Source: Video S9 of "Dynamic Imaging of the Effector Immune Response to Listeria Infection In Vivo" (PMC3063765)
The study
The authors use confocal intravital microscopy of the spleen's subcapsular red pulp in living, anaesthetised mice to follow immune cells during infection with Listeria monocytogenes (Lm).

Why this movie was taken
To compare T cells that recognise an Lm antigen with T cells of mixed specificity in the same tissue. CD8+ T cells activated in vitro were transferred into CD11c-EYFP CB6/F1 mice 48 h after infection with 2.5×10^4 Lm-RFP and imaged 24 h later (72 h post infection). Green: CD11c-EYFP+ dendritic cells. Blue: L9.6 T cells (Bodipy-630), specific for the Lm p60 217–225 peptide. Magenta: polyclonal T cells (Snarf-1), the internal control. Red: Lm-RFP, expressed by bacteria in the host cytosol. Colour key at right. Two clips appear to run in succession: the first has no Lm-RFP label (probably distal to a focus; inferred), the last is labelled Lm-RFP. Scale bars: 50 µm at first, apparently 100 µm at the end. Frames are probably 30 s apart; the clock reads 0 at the start and 14:30 at the end, probably restarting between clips.

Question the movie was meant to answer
How do antigen-specific and polyclonal CD8+ T cells move, and does this differ between cell types or locations?

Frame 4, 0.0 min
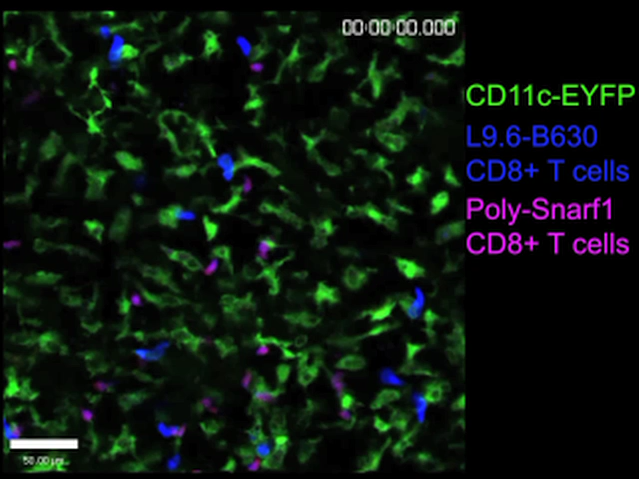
The subcapsular red pulp of the spleen is a blood-filtering tissue in which CD11c-EYFP dendritic cells form a dense network, many with branching processes, through which CD8+ T cells must crawl. Infected or antigen-bearing cells display Listeria peptides on MHC class I. L9.6 T cells can recognise p60 217–225, which other work shows is presented by H-2Kd (PMC5958313), a molecule CB6/F1 mice inherit from their BALB/c parent. In other systems, T-cell receptor engagement raises calcium and adhesion and slows or stops the cell. Polyclonal T cells, also activated but mostly unable to see this peptide, control for slowing imposed by the tissue or by inflammation itself.

At this moment, three days into infection, both effector populations have entered the red pulp and lie scattered as single cells or small groups, without gathering at one site. Several L9.6 cells are elongated or bent, as crawling T cells often are, and some polyclonal cells are elongated too. Members of both populations touch dendritic cells, so contact alone does not show antigen recognition; in such a crowded network, much of it is probably incidental. The opening title card places this tissue distal to Lm-RFP foci, so local antigen should be scarce, and motion must show whether L9.6 cells are arrested or searching.

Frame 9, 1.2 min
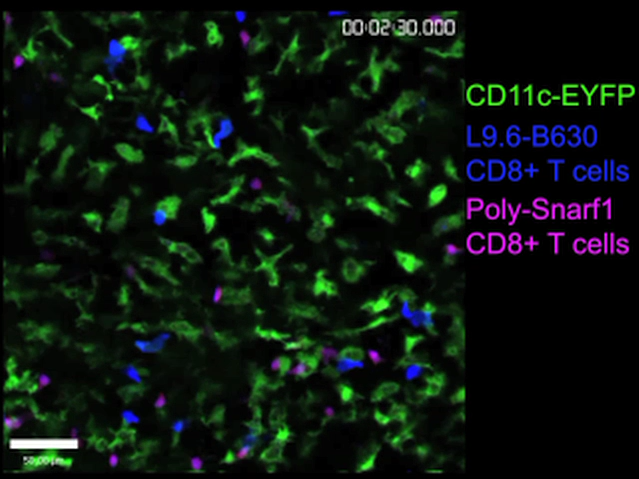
Most L9.6 cells are searching rather than arrested, and polyclonal cells move through the same dendritic-cell network. Over the 2.5 min on the movie clock, several L9.6 cells crawl about 20–40 µm, or very roughly 8–16 µm/min, and they keep changing shape. Dendritic-cell bodies slide together by only about 6 µm while some processes remodel, so this is mostly T-cell migration; tissue drift adds only a small part.

Individual L9.6 cells differ. One stays beside a bright dendritic cell, and another hardly moves within the parenchyma. A third reaches a dendritic cell within 30 s, then works its way around it instead of leaving. A polyclonal cell stretches into a broad front and thin tail, then fades, probably by crawling out of the optical section. These L9.6 pauses could be antigen sensing, adhesion or tight passages. Some polyclonal cells also move little, so slowing alone does not show recognition. The lack of population-wide L9.6 arrest fits scarce cognate peptide here, as expected away from a focus.

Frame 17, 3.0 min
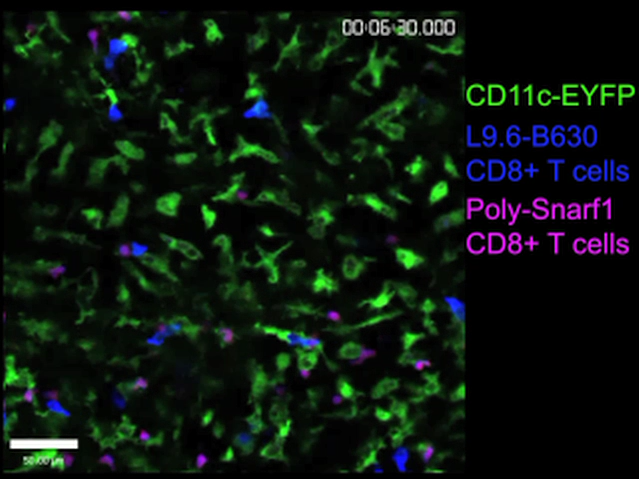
L9.6 cells keep searching, and their dendritic-cell contacts are mostly brief. Two that were touching dendritic cells pull away: one crawls about 30 µm to another dendritic cell, and the other moves a similar distance until it lies beside a slower polyclonal cell, probably a chance encounter. The fastest clear L9.6 track is nearly straight, about 55 µm in 4 min (roughly 13 µm/min), while other cells turn, fade or enter the field. Anchored dendritic-cell bodies confirm that the T cells are moving themselves.

One L9.6 cell has stayed beside the same bright dendritic cell throughout, and an elongated one in the parenchyma has barely shifted. The first could be recognising peptide, but neither shows signalling. Polyclonal cells range similarly: one travels about 30 µm, another only about 13 µm beside a dendritic process. This overlap suggests that tissue structure and shared adhesion or chemokine cues, rather than p60 recognition, dominate motility here.

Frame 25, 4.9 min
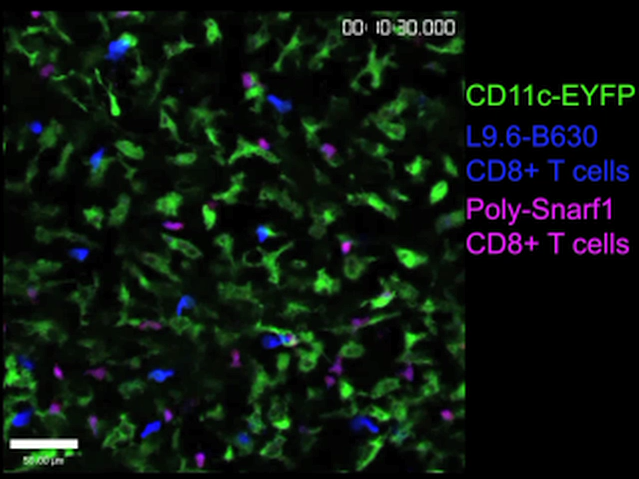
L9.6 cells go on searching, and most of their stops prove temporary. One L9.6 cell leaves its dendritic cell just as a polyclonal cell moves onto the same one, so shared cues such as chemokines or adhesion, or simply the crowded path, could bring T cells there without p60 recognition. The touching L9.6 and polyclonal pair also separates and heads in roughly opposite directions, each covering about 40 µm in 4 min (roughly 10 µm/min), which supports a chance encounter.

An elongated L9.6 cell, probably the one noted as barely shifting, lingers, then bends and crawls about 25 µm away, so its pause was not lasting arrest. Other L9.6 cells come into focus from deeper or shallower tissue. One of them keeps to the same dendritic cell for about 2 min, but another surfaces within the curved process of a stellate dendritic cell and crosses about 20 µm to a compact dendritic cell within roughly 1.5 min, so it samples both without stopping for long at the first.

The exception is still attached to its bright dendritic cell after 10.5 min, changing shape without leaving. Antigen presentation by an uninfected or distant-derived dendritic cell could explain this, but so could local adhesion or confinement.

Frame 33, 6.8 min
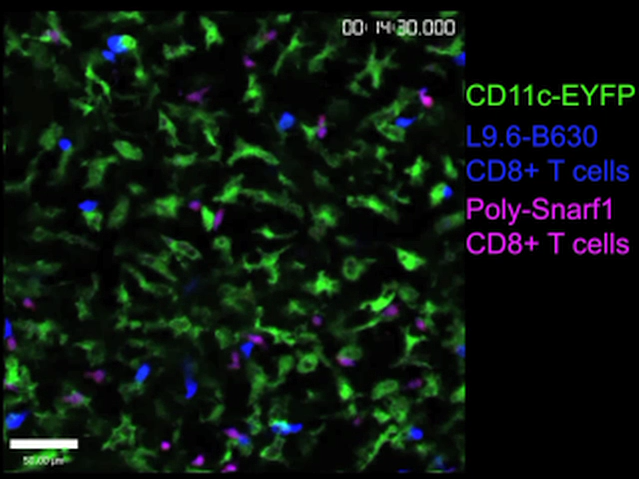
L9.6 cells keep cycling between crawling and dendritic-cell contact, so most of this tissue still does not arrest them. Over 4 min on the movie clock, one runs almost straight for nearly 60 µm (about 14 µm/min) and only at the end overlaps a bright dendritic cell; another covers about 40 µm. A third slides off its dendritic cell, moves about 25 µm and fades, probably leaving the optical section.

Slowing is again shared: one L9.6 cell brakes beside a dendritic cell for the last 2 min, while a polyclonal cell reaches a compact dendritic cell and crawls around its surface for about as long. Another L9.6 cell creeps only 15–20 µm beside polyclonal cells along a dendritic process, suggesting local structure or adhesion rather than p60.

The persistent L9.6 cell is still attached after 14.5 min, so its contact is long-lived. What looks like a second L9.6 cell arrives in the last 2.5 min but keeps moving, sliding nearly 20 µm along the first cell's free side at about 8 µm/min. Its visit does not show that this dendritic cell stops L9.6 cells in general; local antigen remains possible, as do adhesion and chance.

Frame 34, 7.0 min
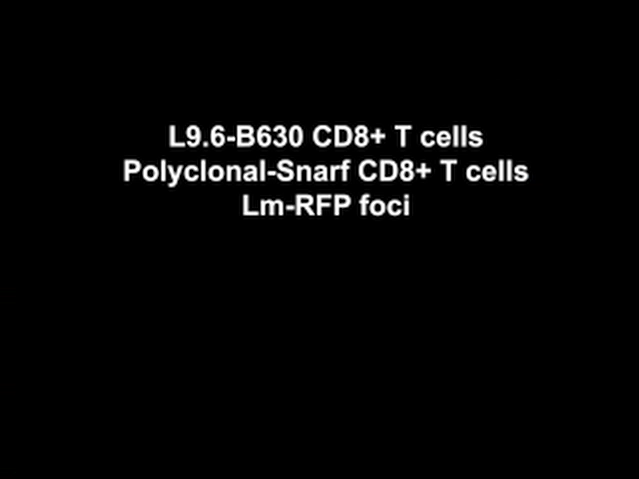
No cells are visible in this interval: a title card ends the first clip, which opened with a card calling that tissue distal to Lm-RFP foci, and announces the same L9.6 and polyclonal CD8+ T-cell populations at Lm-RFP foci. The fate of the L9.6 cell that stayed on its dendritic cell for 14.5 min is therefore unknown.

The next clip should test T cells where bacteria are expressing RFP in host cytosol. p60 is a protein Listeria secretes, and other work shows that p60 released into the cytosol is cut by proteasomes into peptides for MHC class I (PMC3299774), so cognate antigen should be more plentiful there. If recognition controls motility, L9.6 cells should slow or cluster while polyclonal cells keep moving; if both slow, inflammation, adhesion or damaged tissue is more likely. The second outcome is a real possibility: near Listeria foci in the liver, L9.6 cells moved equally slowly whether or not the bacteria carried their epitope (PMC5958313). Differences between clips will compare locations, not the same cells over time.

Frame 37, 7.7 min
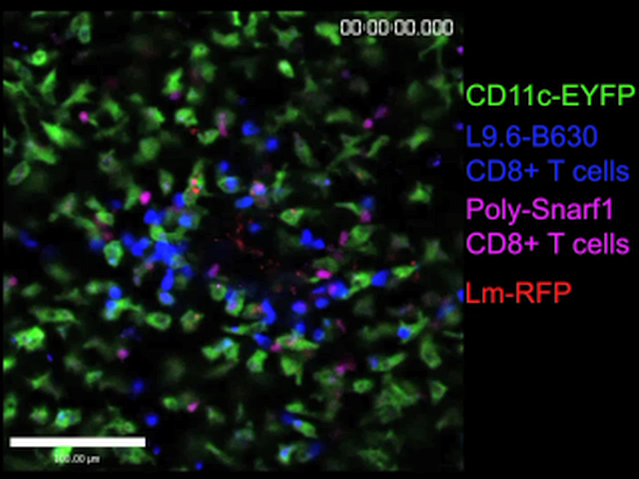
L9.6 cells are concentrated around a Listeria focus, a distribution not seen in the first tissue. Lm-RFP marks bacteria in host cytosol as specks and strands across a core roughly 80 µm wide that has little CD11c-EYFP. The infected cells there are probably mostly unlabelled phagocytes such as monocytes or macrophages, though dendritic cells could have died or been displaced. Lm-RFP also overlaps a few dendritic cells at the rim, so some may be infected or carry bacterial material.

L9.6 cells form a broken ring around this core, with a dense cluster on one flank and only a few inside. Polyclonal cells also reach the rim but are more evenly spread through the tissue, which suggests that antigen helps hold L9.6 cells here, on top of any shared inflammatory recruitment. Many L9.6 cells are compact, as arrested T cells often are, but this clip's clock reads zero, so their motion is still untested.

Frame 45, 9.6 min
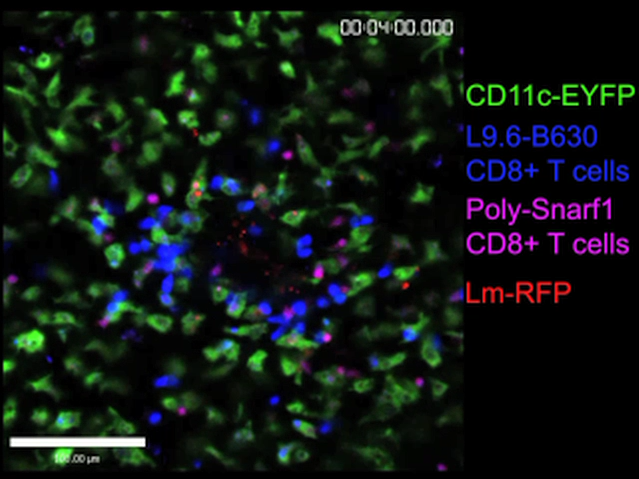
L9.6 cells are largely arrested at the focus, so the concentration around it now looks like retention as well as accumulation. Over 4 min on the movie clock, long enough for a typical L9.6 cell in the first tissue to crawl some 35 µm, cells in the dense flank cluster and one inside the infected core shift only a few micrometres, and a nearby pair merely changes shape. Another crawls about 15 µm toward a rim dendritic cell, then stays there for over 2 min. This fits p60 recognition strengthening adhesion and stopping migration, though no signalling or killing is visible.

Polyclonal cells have slowed almost as much: tracked cells move at a median of about 3 µm/min, against about 2 for L9.6 cells and 8–9 for both populations in the first tissue. Something that does not need p60, such as inflammation, adhesion or crowding, therefore probably brakes both. Memory CD8+ T cells in Listeria-induced red-pulp monocyte clusters behave alike: cells without cognate antigen slow too, and those with it slow further (PMC8442869).

Neither population is uniform. L9.6 cells along another part of the rim rearrange, one outside the ring creeps about 20 µm, and a polyclonal cell crawls roughly 25 µm into that rearranging group, so the rim is passable. Lm-RFP persists in the core.

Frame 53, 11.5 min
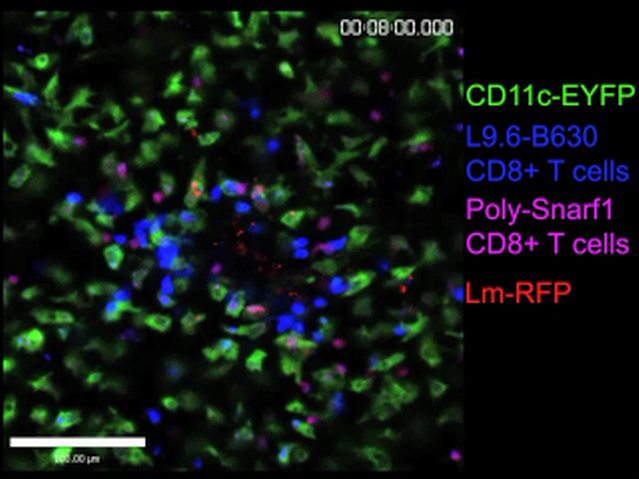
L9.6 arrest at the focus is long-lived: the central cells of the dense flank cluster, the pair at the opposite rim and the cell inside the core have barely moved in 8 min of movie clock. Unlike the passing contacts in the first tissue, this looks like sustained adhesion, probably to cells presenting p60. It is not a rigid block: L9.6 cells at the cluster's edge rearrange, and one near the opposite rim lies stretched beside a polyclonal cell.

A polyclonal cell, probably the one that entered the rim group earlier, crawls out along the core margin, covering about 25 µm at roughly 7 µm/min while the L9.6 cells around it stay clustered. That escape fits antigen-dependent holding of its neighbours, but it is an exception: most tracked polyclonal cells still move at only about 3–4 µm/min, far below their pace in the first tissue, and one stays put beside L9.6 cells at the rim. A few L9.6 cells outside the ring are also still. The brake is therefore largely shared, through inflammation, adhesion or crowding, with p60 recognition perhaps deepening it for L9.6 cells, whose median is about 2 µm/min. Lm-RFP specks persist, with no visible clearance.

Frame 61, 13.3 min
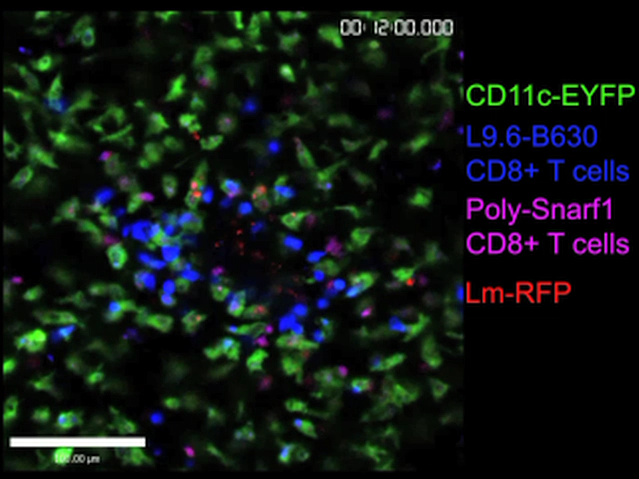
The focus holds most of its L9.6 cells while exchanging a few at its edges. The centre of the dense flank cluster, the compact group at the far lower rim and the cell inside the core stay almost fixed at 12 min on this clock. Meanwhile, one L9.6 cell leaves a dendritic cell outside the flank and crawls about 25 µm inward to another at the cluster's edge, and a second appears to join after a shorter move of about 15 µm. The flank's L9.6 signal rises only about a tenth, within its earlier range, so newcomers or cells coming into focus have not clearly enlarged the cluster. Chemokines probably guide entry, with local adhesion, p60 recognition or both then slowing arrivals.

Arrest can also loosen: of the L9.6 pair at the opposite rim, only one clear cell remains, stretched along the core edge. A neighbouring L9.6 cell that lay against a polyclonal cell for several minutes slides along it until the two touch only end to end.

A polyclonal cell, probably the earlier margin crawler, squeezes about 20 µm out of the rim, then pauses among dendritic cells near a second polyclonal cell that has come into focus. Another next to the core stays put, so slowing is not purely antigen-specific. Lm-RFP persists, with no visible clearance.

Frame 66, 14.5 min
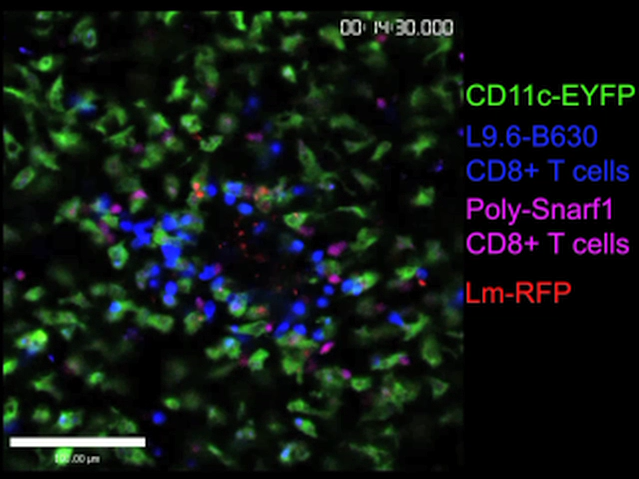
Long-lived L9.6 arrest and local turnover continue together at the focus. Cells in the middle of the dense flank cluster, one beside a dendritic cell containing Lm-RFP and one inside the core scarcely move; the central and core cells have held their places for most of this 14.5 min clip. The far lower rim group, compact through the previous interval, spreads into separate cells. One L9.6 cell crawls roughly 10–15 µm along the cluster's inner edge to a polyclonal cell, and another appears below the cluster, probably from a different depth.

Polyclonal cells remain mixed: one quickly crosses the tissue outside the ring, about 20 µm in 1.5 min, while another stays wedged among L9.6 cells at the rim for at least 1.5 min.

Together, the clips show both populations searching at about 8–9 µm/min in the distal tissue and both slow at the focus, to medians near 2.6 µm/min for L9.6 and 3.2 for polyclonal cells. The clearer antigen-linked difference is accumulation: L9.6 cells crowd the rim far more than polyclonal cells do. Inflammation, adhesion or crowding therefore probably brakes both, with p60 recognition adding retention and perhaps some further slowing. Lm-RFP persists, so these minutes show neither killing nor clearance.

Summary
In the infected spleen's red pulp, effector CD8+ T cells crawl through an anchored dendritic-cell network and slow at a focus of infection. In the first clip, titled as distal to Lm-RFP foci (0–6.8 min; clip clock 0–14:30), L9.6 and polyclonal cells were scattered and searched at similar speeds, with track medians near 8.6 and 8.9 µm/min. Most L9.6 cells left dendritic cells after brief contacts, but one stayed on its dendritic cell throughout.

After the title card (7.0 min), a second tissue held an Lm-RFP focus (7.7–14.5 min; clock again 0–14:30). L9.6 cells already formed a broken ring around its CD11c-EYFP-poor core, with a dense cluster on one flank. Cells in the cluster's centre and one in the core barely moved, while cells at the edges rearranged, a few moved in, and the lower rim group loosened late. Polyclonal cells slowed too, although some crossed or left the rim. Lm-RFP persisted, and no killing was visible.

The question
Partly answered. Location matters strongly for both cell types: medians fall from about 8.6 to 2.6 µm/min for L9.6 cells and from 8.9 to 3.2 for polyclonal cells (compare 0–6.8 with 7.7–14.5 min). At the focus the two speed ranges overlap, with L9.6 cells only slightly slower. The larger difference between cell types is where they gather: L9.6 cells are roughly 11 times denser at the rim than in the surrounding tissue, polyclonal cells about 4–5 times. So this movie supports antigen-linked retention of L9.6 cells, but most of the slowing is shared and probably comes from inflammation, adhesion, crowding or the state of this tissue. Other work leaves room for both: cognate antigen deepened arrest of memory CD8+ T cells in red-pulp monocyte clusters, where non-cognate cells also slowed (PMC8442869), whereas near liver foci L9.6 cells moved equally slowly without their epitope (PMC5958313). Receptor signalling is not reported, crowded cells are hard to track, and the clips show one tissue area each.

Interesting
1. L9.6 cells ring the core, with few inside. Antigen-presenting cells at the rim may trap them, or the core may be hard to enter. The pattern is clear, its cause uncertain. Labelling phagocytes, cell death and matrix, and blocking H-2Kd–p60 recognition, could separate these.

2. Both populations are slow even outside the ring (medians near 3–4 µm/min more than 85 µm from the core's centre). Inflammatory adhesion or poor blood flow may spread beyond the infected cells, or this preparation may simply be slower. The slowing is clear, its cause is not. Imaging near and distant tissue in the same spleen, with integrin blockade and flow tracers, would test this.

3. One L9.6 cell stayed on a dendritic cell for about 14.5 min in tissue distal to foci; a second L9.6 cell came close but kept sliding past. That dendritic cell may present acquired p60, or offer only adhesion. The long contact is fairly certain, recognition is not. Calcium reporters in L9.6 cells and H-2Kd-deficient dendritic cells would test it.

4. Lm-RFP persisted despite prolonged L9.6 arrest. Killing may be slow, or arrested cells may mainly release cytokines, or RFP may outlast its bacteria. Persistence is clear, these explanations are guesses. Longer imaging with death and bacterial-viability reporters, plus perforin- or IFN-γ-deficient L9.6 cells, would help.

